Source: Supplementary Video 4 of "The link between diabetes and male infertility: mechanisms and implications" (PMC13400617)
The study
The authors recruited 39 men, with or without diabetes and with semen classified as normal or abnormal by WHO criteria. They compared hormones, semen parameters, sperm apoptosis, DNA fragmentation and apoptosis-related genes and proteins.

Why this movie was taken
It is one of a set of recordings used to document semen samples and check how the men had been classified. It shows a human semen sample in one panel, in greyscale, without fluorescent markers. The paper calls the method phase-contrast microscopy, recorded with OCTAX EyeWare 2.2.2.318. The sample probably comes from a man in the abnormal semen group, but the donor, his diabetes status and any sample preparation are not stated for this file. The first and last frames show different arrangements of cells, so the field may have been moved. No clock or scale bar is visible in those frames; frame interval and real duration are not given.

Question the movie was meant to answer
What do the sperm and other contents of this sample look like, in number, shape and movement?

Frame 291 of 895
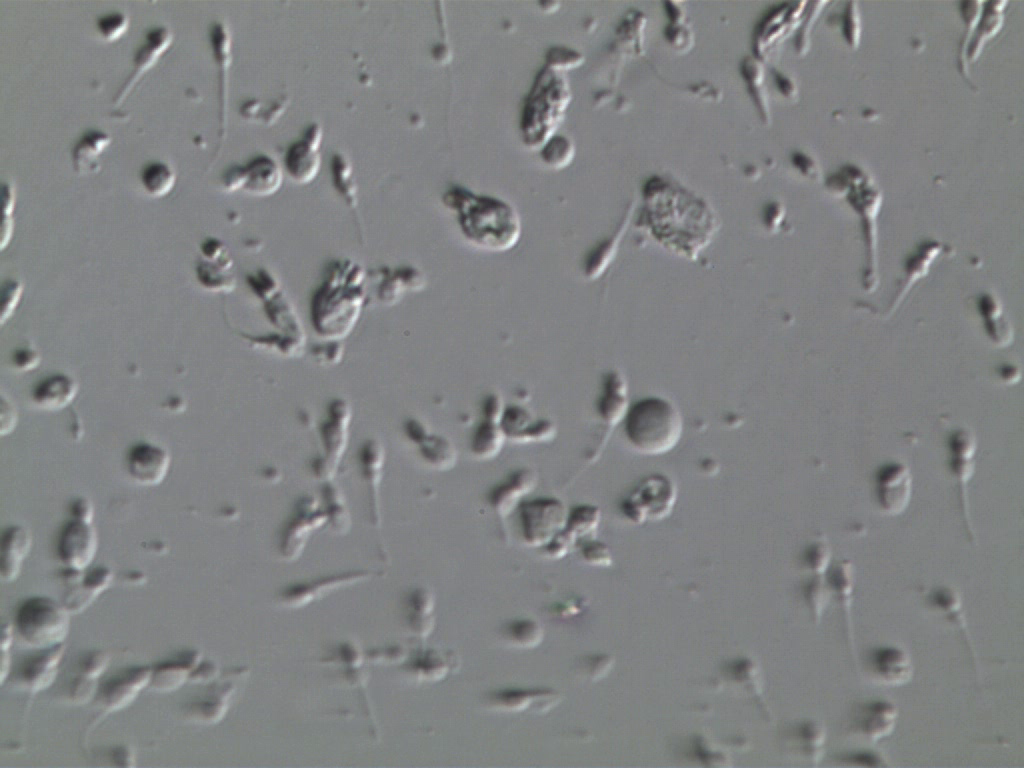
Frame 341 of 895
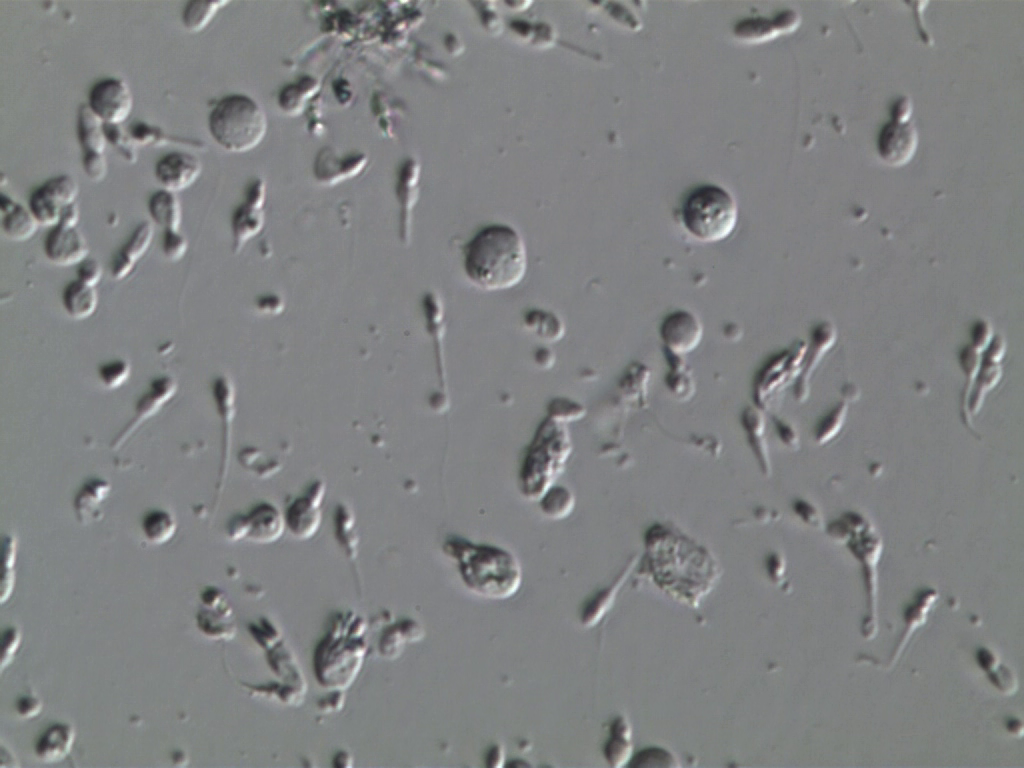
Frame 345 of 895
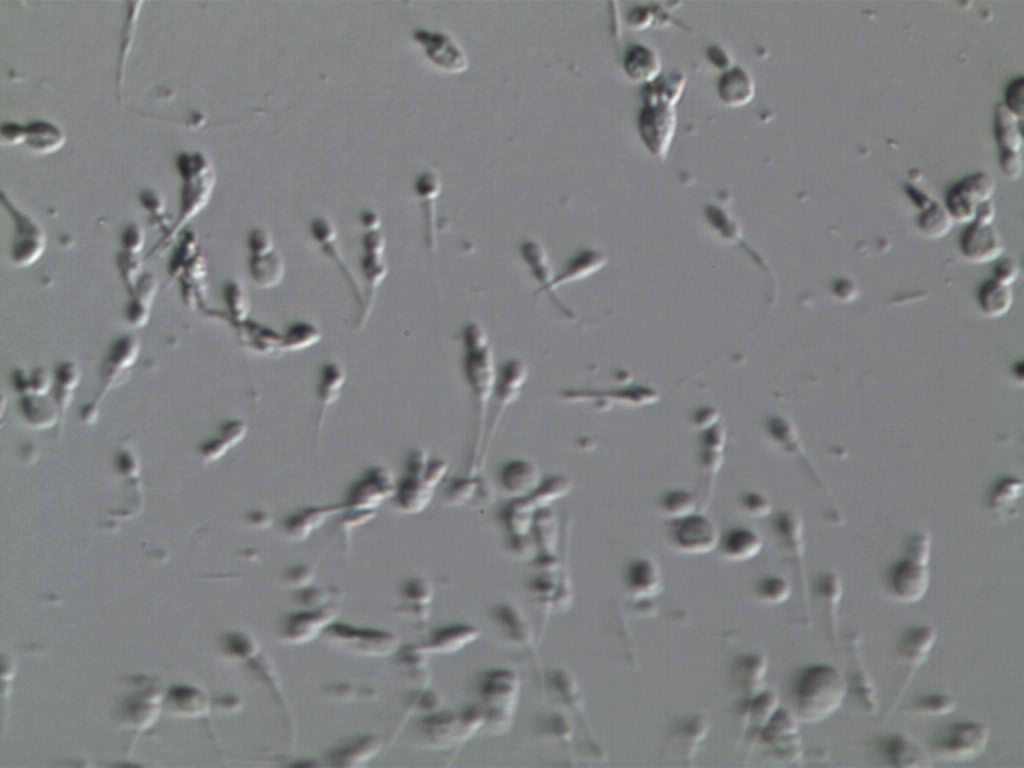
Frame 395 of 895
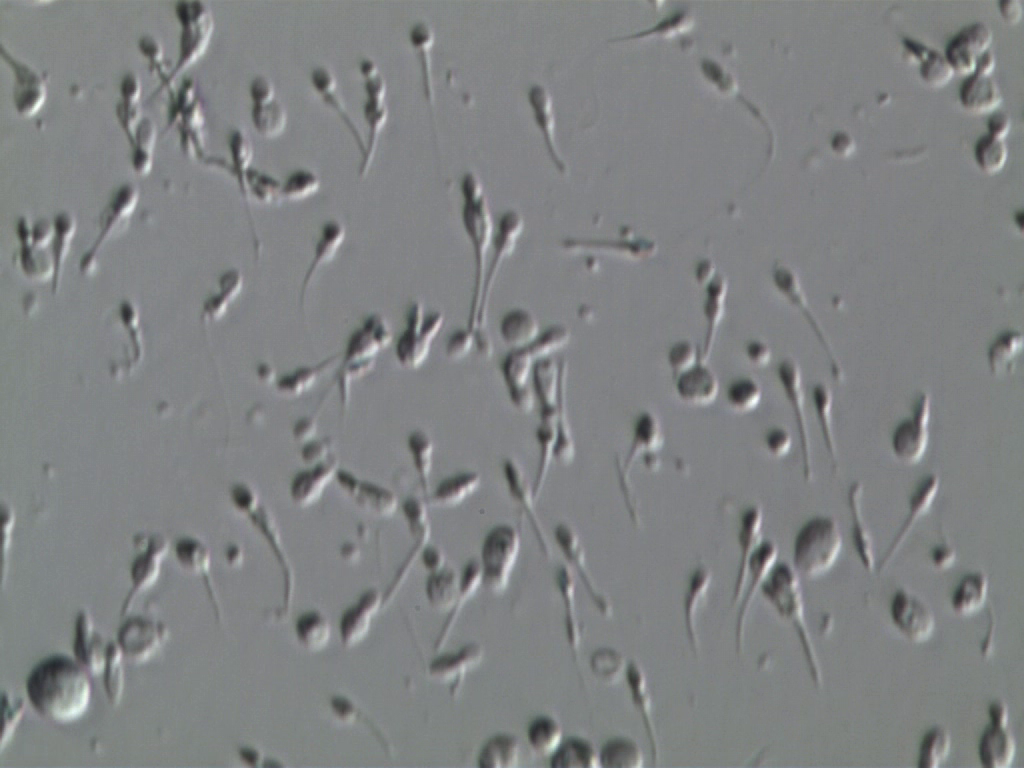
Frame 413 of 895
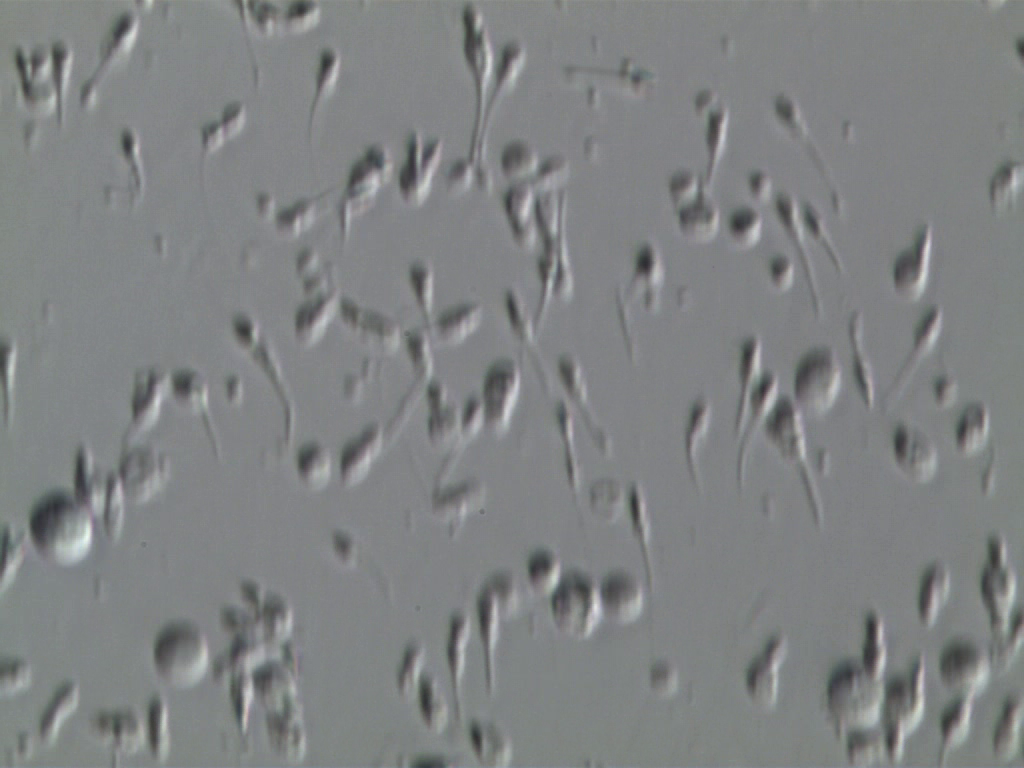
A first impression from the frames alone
Rod-crowned bodies recur, and one appears to taper into a fine flagellum. Seen: several bulky granular bodies carry two or more dense elongated rods side by side at one end. After the magnification change one has a crown of rods, a granular middle and a taper reaching a fine filament; another nearby has a forked end and a single taper. Inference: the order rods, then cytoplasm, then tail suits conjoined elongating spermatids (heads together, tails together, shared cytoplasm) better than random engulfment, where rods should lie in any direction. Known: sister spermatids are joined by bridges and can merge into symplasts. The recurrence suggests a repeated failure of spermatid separation rather than one odd cell. A macrophage binding sperm heads remains possible.

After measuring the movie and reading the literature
Several sperm heads on one shared cell body
In one man's abnormal semen sample, 12 bodies picked out by eye appear to carry two or more sperm-like heads at one end of a single lump of cytoplasm (3 of the 12 carry three or more), perhaps because sister sperm cells did not separate; no stain tests this.

The deciding tests, stains for DNA, acrosome, tubulin and CD45/CD68, cannot be run on this unstained movie. So the shape is seen; the origin is inferred.

I picked 12 bodies by eye in 7 sharp fields, about 3% of 373 segmented objects. Each carries sperm-like heads at one end of a plump body; 3 of 12 have three or more. The rods average 22.5 px, similar to or a little shorter than single heads in the same fields, and thin and oval heads can share a body. They are best read as flattened sperm heads, some seen edge-on. Four of 12 taper to a stalk and 2 of 12 reach a visible filament.

Heads point outward, on average 16 degrees from the body axis, but I chose bodies for that look, and single cells also mostly lie vertical. One crown tilts 41-46 degrees, and at least three other bodies carry heads at several places, at the opposite end, or in a heap. The stronger point is likeness: many single cells here have a head, then a large droplet, then a tail, and the crowns look like that with more heads.

One body was tugged. A swimmer pushed the crown; rods and granular middle moved about 20 px together while the joint and the bulky neighbour stayed put. The neighbour is therefore not joined along its length. The filament moved the other way (r = -0.99), but it had begun drifting earlier, and the crown stretched away from the joint instead of pivoting rigidly. Stuck cells would also move together. The filament does not beat.

Chance matters. Random heads give 0.5-1.6 side-by-side pairs per field, so 9 two-rod bodies in 7 fields are no excess. Triples by chance are rare, 0.006-0.05 per field against 3 in 7. I therefore put conjoined spermatids at about 60% for the three-headed crowns and the tugged body, and 45% for the rest. Shed Sertoli cytoplasm, sticking and phagocytes remain open.

The paper's Fig. 2B shows and arrows one of these bodies, but its caption names enlarged heads and retained droplets. None of 5 other movies, sampled only, shows a crown. The nearest opened paper, PMC4794220, describes multinucleated seminal germ cells; mouse multinuclear elongated spermatids and human multi-headed sperm are also known. This is a new case of a known kind, in one sample.

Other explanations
1. Shed Sertoli-cell cytoplasm holding several spermatids, 15%. For: multinucleated seminal round cells with sperm-shaped nuclei, interpreted that way, are published (PMC4794220). Against: in Sertoli crypts heads point in and tails out (established knowledge); here heads stick out and 4 of 12 taper at the other end. Untested without vimentin.
2. Sticking or overlap of separate cells, 13% for crowns, about 30% for two-headed bodies. For: chance gives 0.5-1.6 pairs per field, and the fusiform neighbour at 785-895 only touches. Against: one body is visible behind the heads, and chance triples are rare.
3. Macrophage or other phagocyte, 10%, favoured for the granular body at 761 (770,520). Against for crowns: heads-out at one pole, taper on some. Untested without CD45/CD68.
4. Multi-headed sperm from failed meiotic division (AURKC-like): a possible cause within the main reading, not excluded; no genotype or ploidy. Most single heads do not look giant.
Artefact, 2%: bodies persist through static runs and the magnification change.

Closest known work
Nearest, opened (passages): PMC4794220, human seminal round cells with several haploid nuclei, some sperm-shaped, in one cytoplasm. Same: several germ nuclei in one cytoplasm in ejaculate. Differs: interpreted as Sertoli-encased round cells; no protruding crown or tail in passages read.
PMC12534425 (opened, passages): mouse testis, multinuclear spermatids including 12 polarized late ones in a common cytoplasm. Differs: mouse, fixed testis; release speculative.
PMC10494959 (opened, passages): infertile man, AURKC mutation, multi-headed multi-flagellated sperm. Differs: unshed shared cytoplasm not described in passages read.
PMC9580829 (opened, passages): sperm with two or more nuclei in translocation carriers.
PMC5732304 (abstract in a check, not opened): Sox30 mouse symplasts, arrested round.
Left as possibly new: live views of heads-out, droplet-bearing multi-headed bodies in one human ejaculate, if they are what they seem.

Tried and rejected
Active flagellum: kymographs show drift and a folding tip, no beat. V-shaped pair as one conjoined body: rejected, the fusiform partner stays at (0,0). Agreement of direction between bodies, and polarity statistics on selected bodies: not used as strong evidence. Number of two-headed bodies: rejected as evidence, near chance. Two mobile control templates gave poor matches (mostly 0.3-0.9) and were not used; rod tracking after 885 failed (about 0.5). Spermiophage search found nothing relevant.

